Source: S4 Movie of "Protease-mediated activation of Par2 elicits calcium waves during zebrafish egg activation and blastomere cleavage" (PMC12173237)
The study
The authors use protease inhibitors, mutants and calcium imaging to ask whether serine proteases and the protease-activated receptor Par2a act in zebrafish egg activation. Zebrafish eggs can be activated by contact with water or medium, without sperm.

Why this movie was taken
To compare living eggs from wild-type (WT) and homozygous par2a mutant mothers. Six panels, one egg each. Top row: naturally fertilized; bottom row: activated without sperm. Columns: WT (left), par2a−/− "mild" (middle), par2a−/− "severe" (right); mild and severe are the authors' classes for clutches from different mutant females. Transmitted light, probably Nomarski (not stated for this movie), with no fluorescent marker. The chorion is the outer envelope around the egg. The printed clock runs from 0.0 to 120.0 min after fertilization/activation; 49 frames, so about 2.5 min apart if evenly spaced. Scale bar 200 µm.

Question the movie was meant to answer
How do the chorion and the egg inside it change over two hours, and does this differ with the mother's genotype or with fertilization?

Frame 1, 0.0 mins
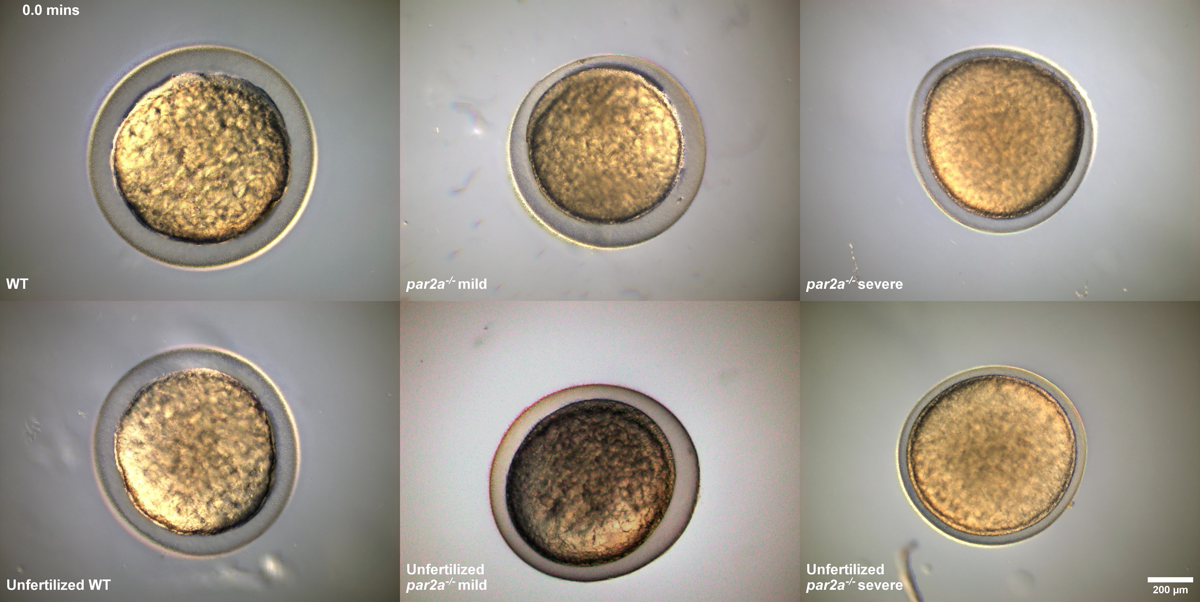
Each egg is a single large cell, its yolk still mixed with cytoplasm, enclosed by an acellular chorion. In zebrafish, water or sperm contact normally triggers a rise in cytosolic calcium, and cortical granules beneath the plasma membrane then exocytose. Their contents draw water in beneath the chorion, lifting it off the egg and opening the perivitelline space. Over the following tens of minutes, actomyosin-driven flow carries cytoplasm out of the yolk to the animal pole, building the blastodisc; a fertilized egg then cleaves. Par2a is a G-protein-coupled receptor opened by protease cleavage, so it could plausibly link an egg protease to calcium release. Mutant mothers test this because the egg's machinery is maternally supplied, and the unfertilized row separates activation from sperm entry.

Activation is already under way at clock zero: both WT eggs sit within a broad perivitelline space, roughly 100 µm wide, so the chorion began lifting before this frame. The mild mutants have a space too, uneven around the unfertilized egg, while both severe eggs nearly fill their chorions. That fits weaker or later granule release, though one frame cannot tell delay from failure. No egg shows a distinct blastodisc, so cytoplasm and yolk have not visibly separated. The unfertilized mild egg's darkness may be only illumination.

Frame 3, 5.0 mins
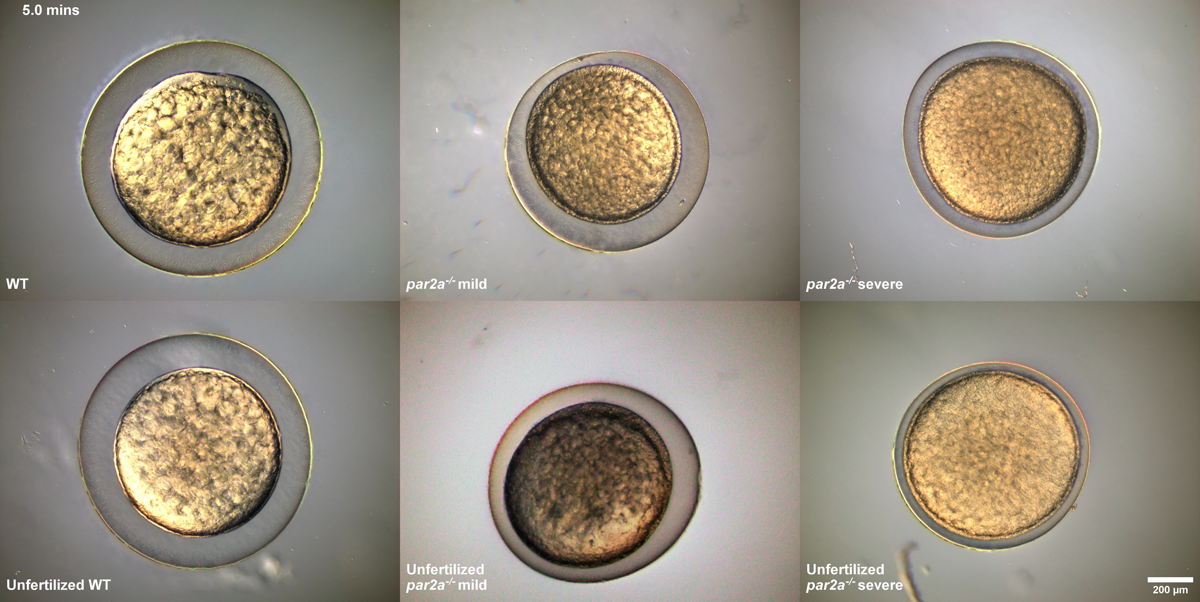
Water is still entering the perivitelline space of the WT eggs, and the chorion expands while the egg itself stays about the same size. The unfertilized WT chorion grows from about 0.9 to just over 1.0 mm across, catching up with its fertilized neighbour, which expands less. In both, more of the gain comes in the first half of the interval, as expected if granule contents drive an osmotic influx that slows as the chorion stretches and hardens. This lifting clearly needs no sperm.

The fertilized mild chorion widens by about 4%, and its unfertilized counterpart by only about 1%. Both severe chorions expand by about 4–5%, so elevation is weak rather than absent. The severe eggs do not draw in as the WT eggs begin to: the unfertilized one widens along with its chorion, so the space between them hardly opens. That favours reduced granule release, with passive swelling of egg and envelope a likely contributor. The fertilized severe egg rounds up from its angular outline, perhaps as its chorion loosens.

WT egg margins look smoother, and their yolk globules more distinct, but sharper focus contributes. No clear blastodisc has formed.

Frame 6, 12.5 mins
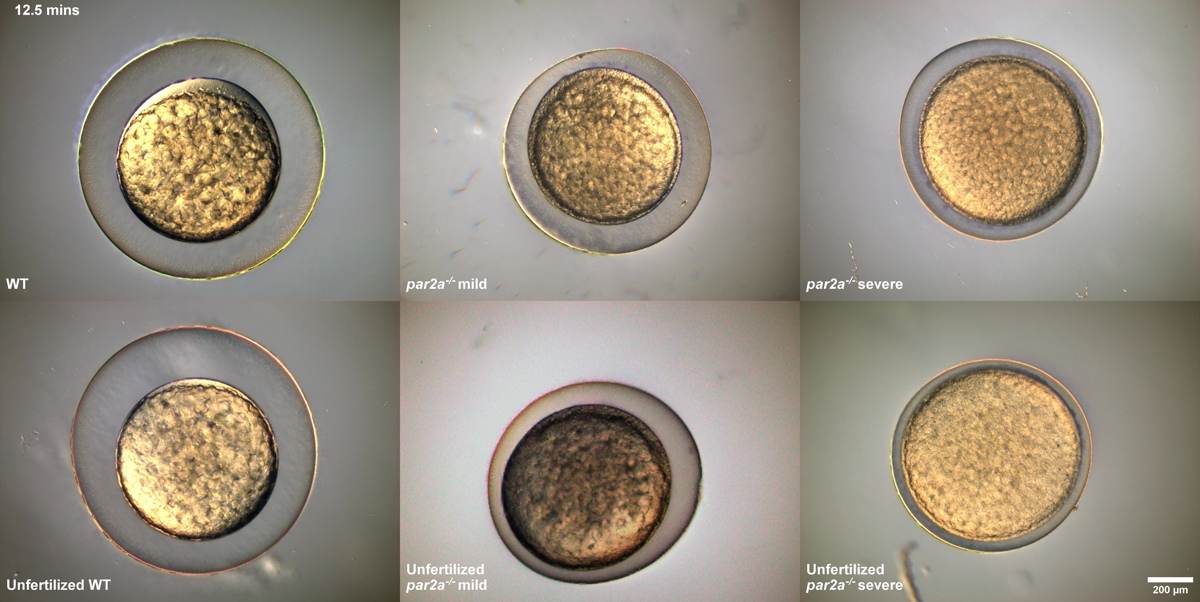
Cytoplasm is beginning to separate from yolk in the fertilized WT egg. A clear cap thickens to about 75 µm over one pole as the granular yolk recedes beneath it, the first distinct sign of a blastodisc and so probably the animal pole. In zebrafish, actomyosin activity drives this segregation after the calcium rise. The unfertilized WT egg has only a thinner clear rim, about 30 µm, which hints that streaming starts without sperm, though its tilt could hide a cap.

Both WT chorions widen to about 1.08 mm and then nearly stop, so elevation is approaching its limit. The fertilized WT egg also narrows by roughly 8% and its unfertilized counterpart by less. Cortical contraction rounding the cells up toward the viewer is a likely cause, but fluid loss is possible.

No mutant egg shows a clear cap. The unfertilized severe egg swells instead of narrowing, gaining about 2% in width by 10 min as its chorion widens, so it still nearly fills its envelope; water uptake or flattening could explain this. The other mutant eggs change little in size. Three mutant chorions widen by 2–3%, while the unfertilized mild one hardly moves. Elevation therefore remains weak, and segregation may be delayed, although an animal pole facing the viewer could conceal it.

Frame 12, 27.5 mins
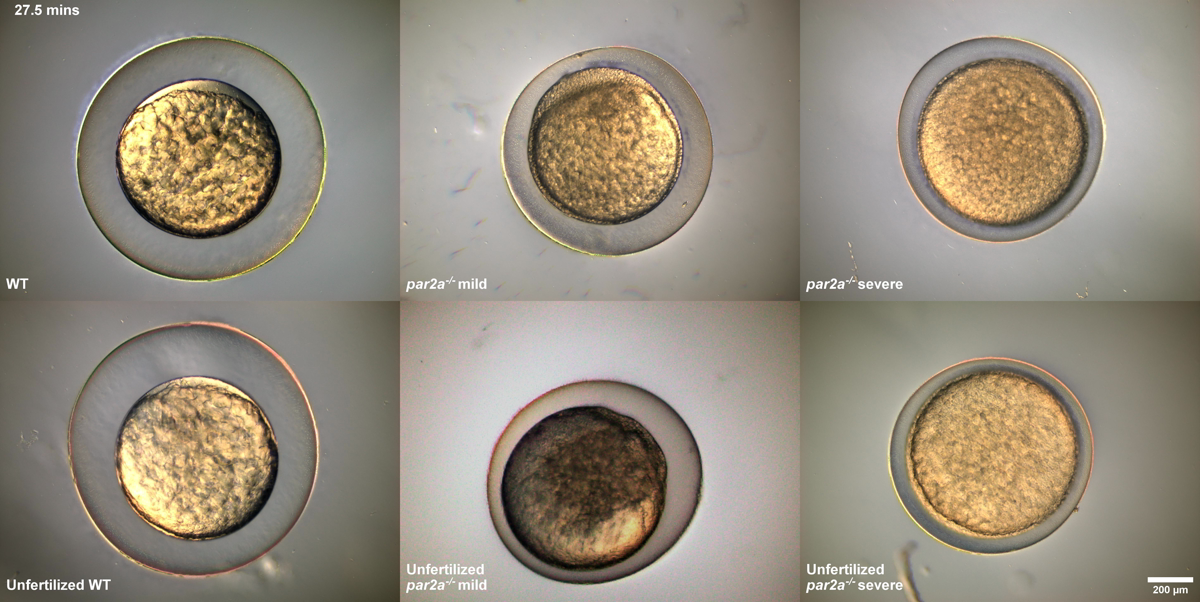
Cytoplasm and yolk continue to separate in WT, and the mutants now show signs of reorganizing as well. The fertilized WT egg keeps its clear cap, which looks thinner from about 25 min, probably because the egg tilts. The yolk beneath turns coarser and more streaked, consistent with cytoplasm draining between globules toward the blastodisc. The unfertilized WT cap thickens slightly, to about 45 µm, strengthening the case that segregation needs no sperm. Both WT chorions are near their plateau.

In the fertilized mild egg, a finely granular cap bordered by a darker band emerges after about 20 min, roughly where a blastodisc would form. This suggests segregation delayed rather than lost, with yolk still mixed into the cap. The unfertilized mild egg separates a smooth, pale yolk region from coarser material, and a thin granular rim with an uneven margin appears on the side away from it, probably its own poorly cleared cap.

The fertilized severe egg shows no cap. The unfertilized one stops swelling and narrows by 3–4%, so its perivitelline space finally widens; cortical contraction could explain this. A thin granular crescent, 30–40 µm deep, gathers along one side of it from about 22.5 min, a first hint of weak segregation.

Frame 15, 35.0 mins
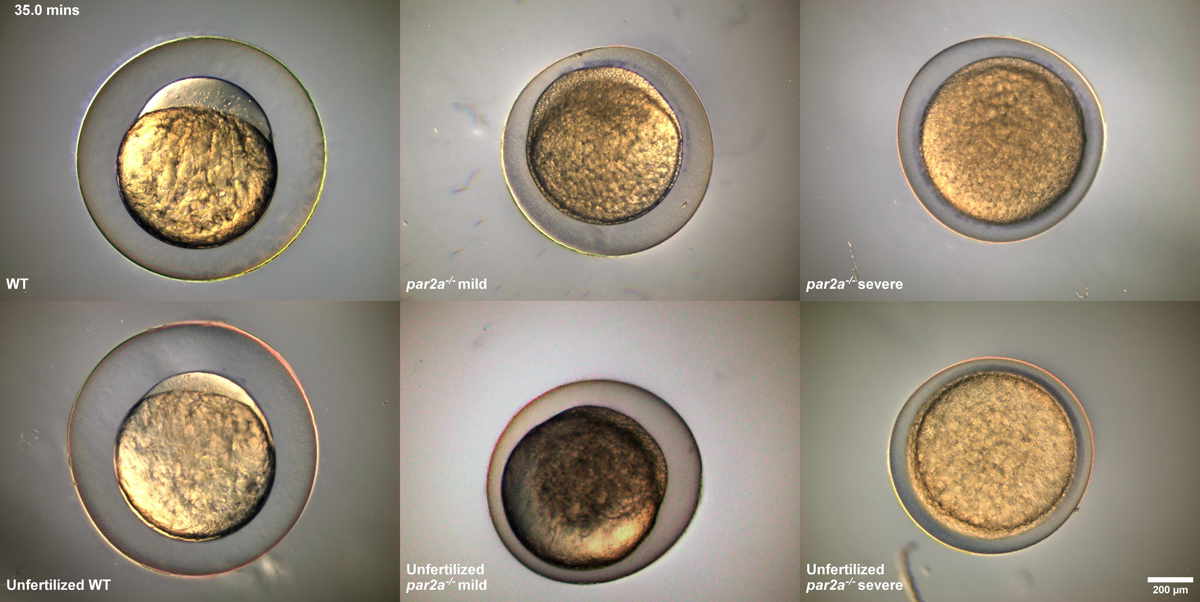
Cytoplasm is now collecting quickly at the animal pole of the fertilized WT egg. Its blastodisc deepens to about 130 µm, mostly in the first 5 min, and bulges above the yolk. The whole cell lengthens by about 8% along this axis, so it is changing shape as well as sorting its contents, though rolling back into profile exaggerates the first step. Streaks in the yolk now run toward the disc. Both fit the fast phase of zebrafish segregation at 30–40 min, when axial streamers carry cytoplasm between yolk globules [PMC11302925]. No cleavage furrow is visible.

The unfertilized WT disc nearly doubles, from about 45 to 85 µm, more gradually and without that jump, so the fast phase also needs no sperm.

The fertilized mild cap becomes paler, deeper and better bounded, supporting delayed segregation, but it stays granular. The unfertilized mild egg now has a granular cap of its own, bordered by a darker band and set off by slight constrictions of the margin; its smooth pale yolk lies on the other side.

The severe eggs segregate weakly too. The fertilized one gains a thin granular cap, about 35 µm deep with a dark lower edge, at 32.5–35 min; the crescent in the unfertilized one deepens to about 65 µm and the egg stops narrowing. All chorions hold their size.

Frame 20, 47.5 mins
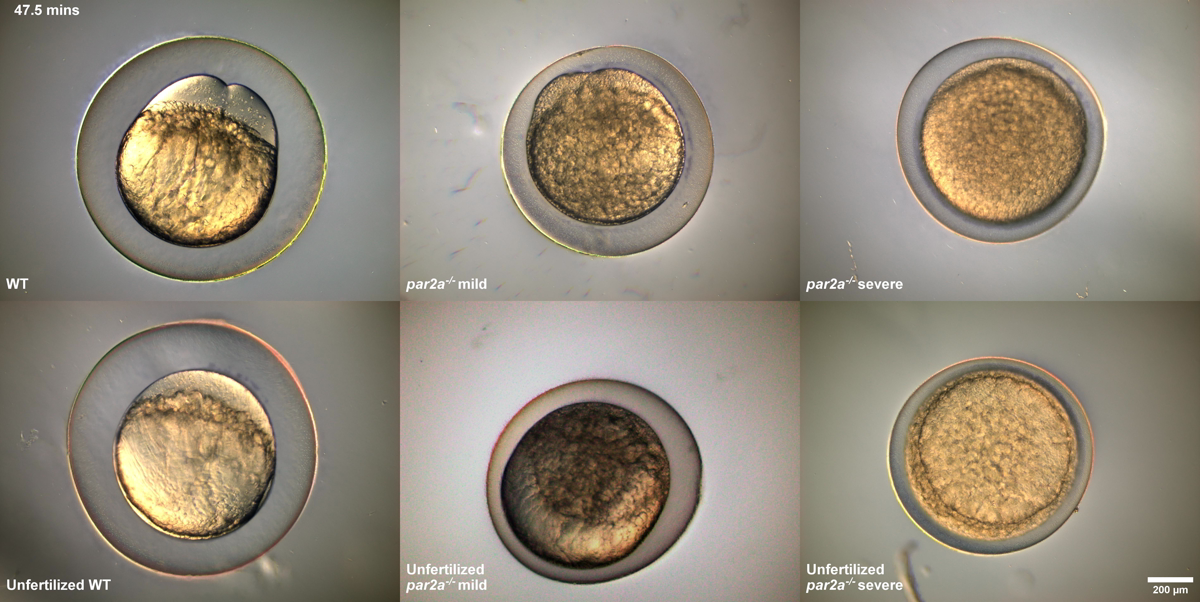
The fertilized WT egg has begun its first cleavage. A notch appears in the blastodisc surface at 45 min and within 2.5 min deepens into a furrow between two bulging lobes. Zebrafish cleavage is meroblastic: an actomyosin ring and midzone microtubules divide the cytoplasm but not the yolk, and here the furrow stays within the clear disc. The timing is normal for a first division.

The unfertilized WT disc deepens further, to just over 100 µm by about 40 min, but stays smooth and undivided. Activation alone therefore builds a blastodisc, while cleavage probably needs the sperm's centrioles to organize a spindle. In both WT eggs the yolk border roughens with coarse globules, so this remodeling does not depend on division.

The fertilized mild egg's cap becomes lobed, with a shallow dip by 47.5 min. This may be a first furrow, or just an uneven cortex over poorly cleared cytoplasm. In the unfertilized mild egg, coarse globules push into the granular cap from about 42.5 min and blur its border, much as in WT. The unfertilized severe egg's crescent deepens to about 90 µm and now continues as a thin band around the egg, while the fertilized one's cap holds at about 40 µm. Neither clears of granules. The chorions stay unchanged.

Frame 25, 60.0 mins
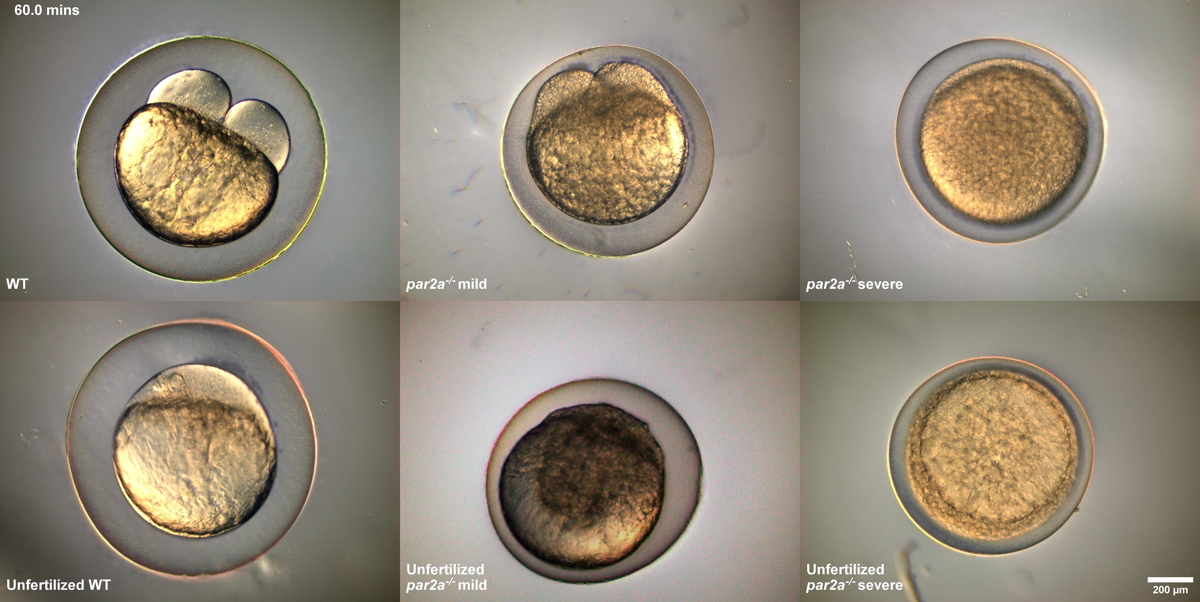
The fertilized WT egg has completed much of its first cleavage. The furrow cuts down to the yolk boundary, and by 57.5 min the lobes round into two clear blastomeres sitting on an undivided yolk cell. Actomyosin tension probably drives this rounding, and the yolk flattens beneath them.

The fertilized mild egg's earlier dip now looks like a true first furrow: it sharpens from 50 min and separates two granular lobes. Division starts nearly in step with WT, so the cell-cycle clock runs while cytoplasm clears poorly; yolk still reaches into the cleft.

The unfertilized WT disc deepens without dividing. Coarse globules push into it from about 50 min, then the yolk border calms, leaving a few globules stranded in the disc. WT yolk smooths over the same period with or without sperm, hinting at a maternal timer driving cortical contraction.

The unfertilized mild egg's margin becomes angular over its cap from about 55 min, and by 60 min the granular cap is again marked off by a dark border. Neither severe egg furrows. The fertilized one keeps its thin granular cap, and the unfertilized one's crescent thickens slightly; for the fertilized one, failed sperm entry and blocked development cannot be distinguished.

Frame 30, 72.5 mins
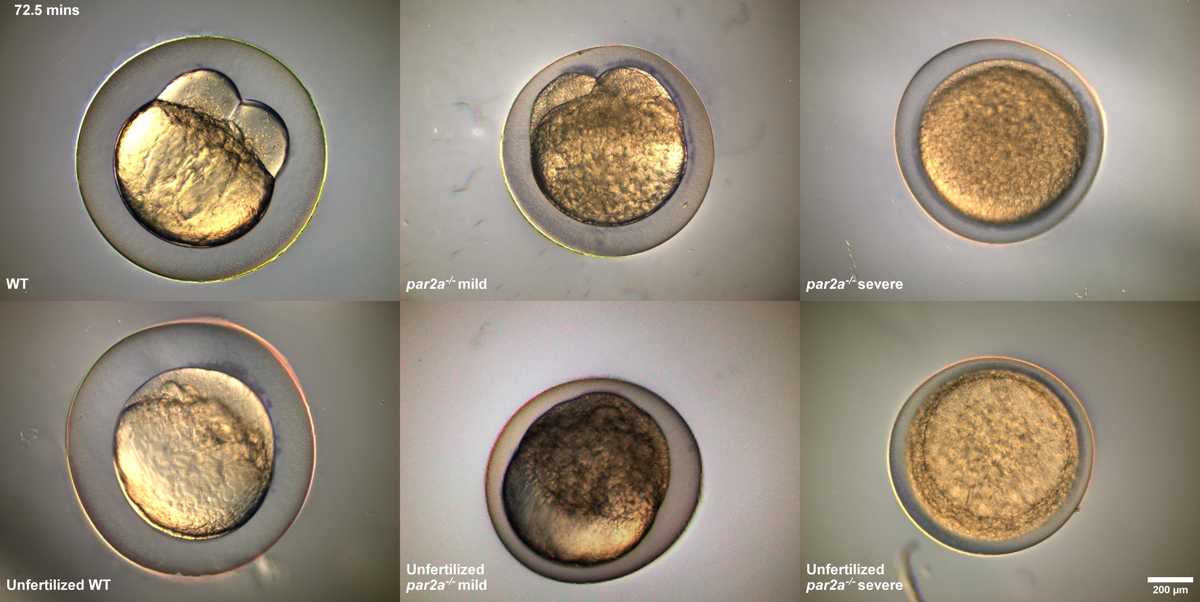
The fertilized WT embryo has left its rounded state: its two blastomeres still bulge at 62.5 min, then spread and press together from about 65 min, leaving a sharp contact line. Cortical relaxation and adhesion after division probably cause this. The second zebrafish cleavage normally runs perpendicular to the first, so it could be hidden from this side; no third lobe is visible.

The yolk roughens again in both WT eggs. Streaks reappear under the fertilized blastomeres and globules push up from about 67.5 min; in the unfertilized egg, the border re-roughens over the same period, around globules left in the disc earlier. This second episode, about 20 min after the first, strengthens the case for a maternal oscillator acting on the cortex without sperm, though tilting may exaggerate it in the unfertilized egg.

The fertilized mild egg keeps its cleft, and a second contour appears inside its lobes from about 62.5–65 min, probably sister cells from its second cleavage. The unfertilized mild egg's granular cap swells into a smooth dome by about 67.5 min, set off from the yolk by a constriction; coarse globules then invade it and its surface turns bumpy by 72.5 min. Activation alone can thus build a blastodisc-like cap in this class too. The severe eggs show no furrow and hardly move, though the unfertilized one's crescent keeps deepening, to roughly 115 µm.

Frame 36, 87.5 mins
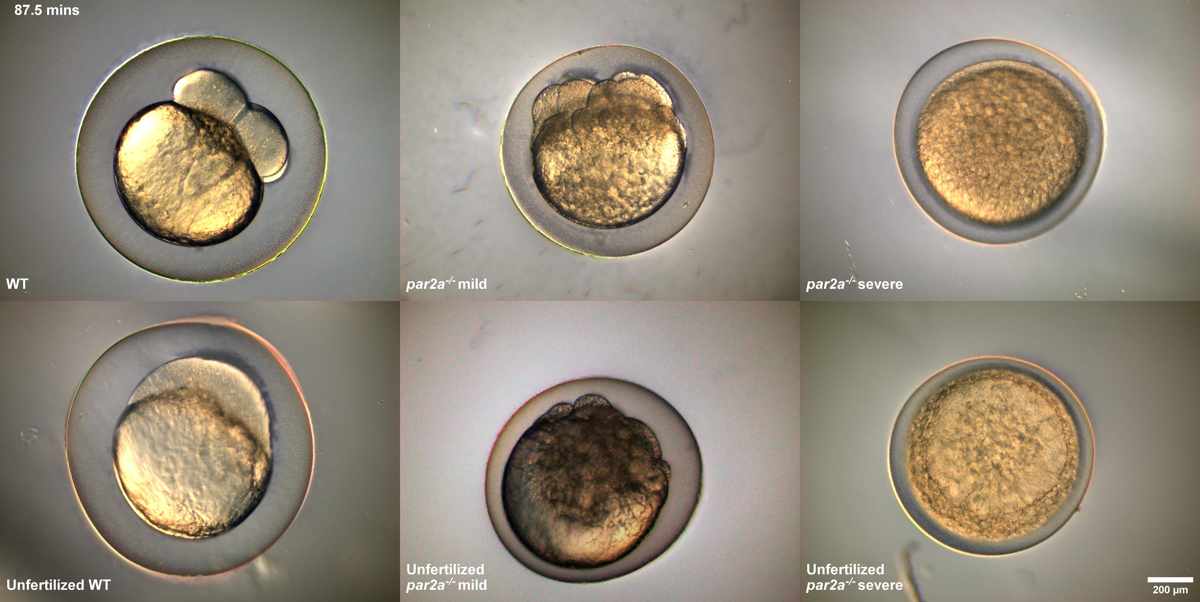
The unfertilized WT egg now tries to furrow and fails. A notch indents its disc at 75 min, deepens by about 77.5–80, then shallows and is gone by 87.5. The maternal cell-cycle clock probably makes the cortex contract without sperm, but with no proper spindle the furrow is not sustained. Sperm centrioles may therefore be needed to complete cleavage, not to start furrowing. Yolk globules retreat as the notch forms, then rise again at 87.5, supporting an oscillator.

In the fertilized WT embryo, yolk globules surge to about 80 min and then settle as the blastomeres round up. A second contour beside one blastomere, visible from 75 min, suggests a hidden sister from the second cleavage.

The fertilized mild embryo keeps dividing. A lower tier of granular lobes rounds up beneath the first pair by about 77.5–80 min, making the second cleavage visible, and at 87.5 min new notches split the upper lobes, probably the third. In the unfertilized mild egg, notches cut the cap from about 75 min, just when the unfertilized WT egg furrows, but here they leave several rounded, granular lobes by 85–87.5 min. This is probably pseudocleavage on the same maternal clock. Neither severe egg furrows or shows this cycling; the unfertilized one's granular crescent only creeps deeper.

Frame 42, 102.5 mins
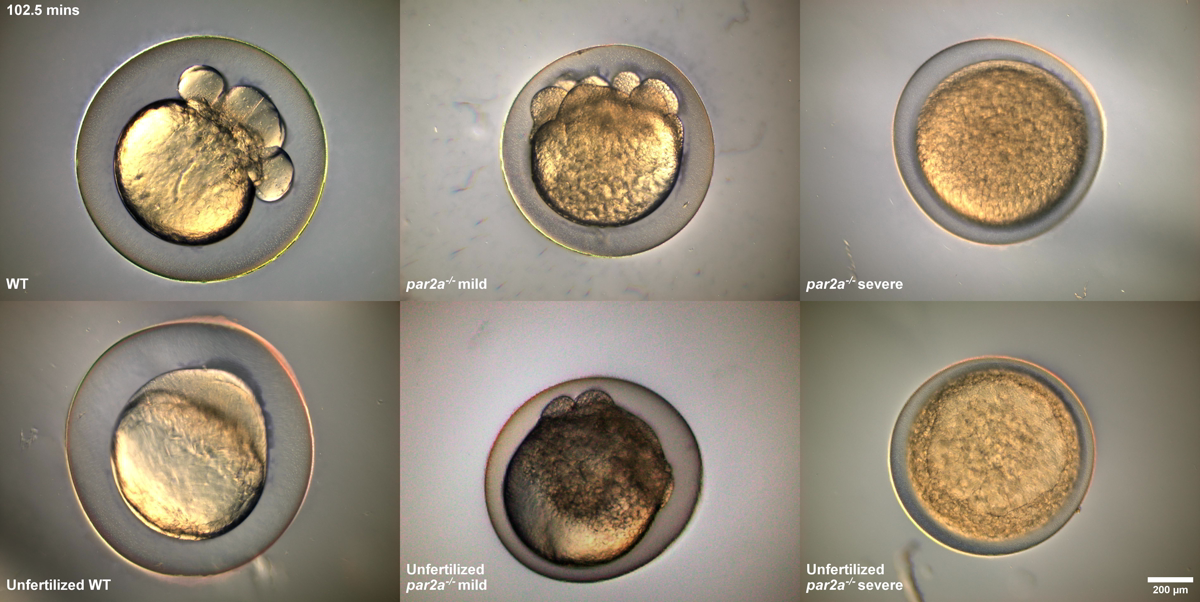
The fertilized WT embryo has made another round of cleavage, probably its third. The two visible blastomeres flatten at 90 min, are notched by 92.5, and form a row of four by 95; the outer cells then round up while the central pair stays pressed together. In zebrafish the third cleavage gives two rows of four, so a second row probably lies behind. Globules pile up under the cells as they divide.

In the unfertilized WT egg, globules invade the disc until about 97.5 min, then retreat; by 102.5 the disc has an angular shoulder and a faint crease. This could be another abortive furrow, roughly 25 min after the first, as the maternal oscillator predicts.

The fertilized mild embryo's granular lobes, four or more in profile, round and separate more clearly, so they are stable cells, formed about 5 min ahead of WT's row.

In the unfertilized mild egg, two neighbouring lobes round up and stand out more sharply by about 92.5–97.5 min, while the lateral ones flatten without vanishing. Lobes of such unequal size and stability favour pseudocleavage over orderly division. The severe eggs stay uncleaved and almost motionless: the fertilized one keeps its thin cap, and the unfertilized one's crescent exceeds 120 µm at its deepest.

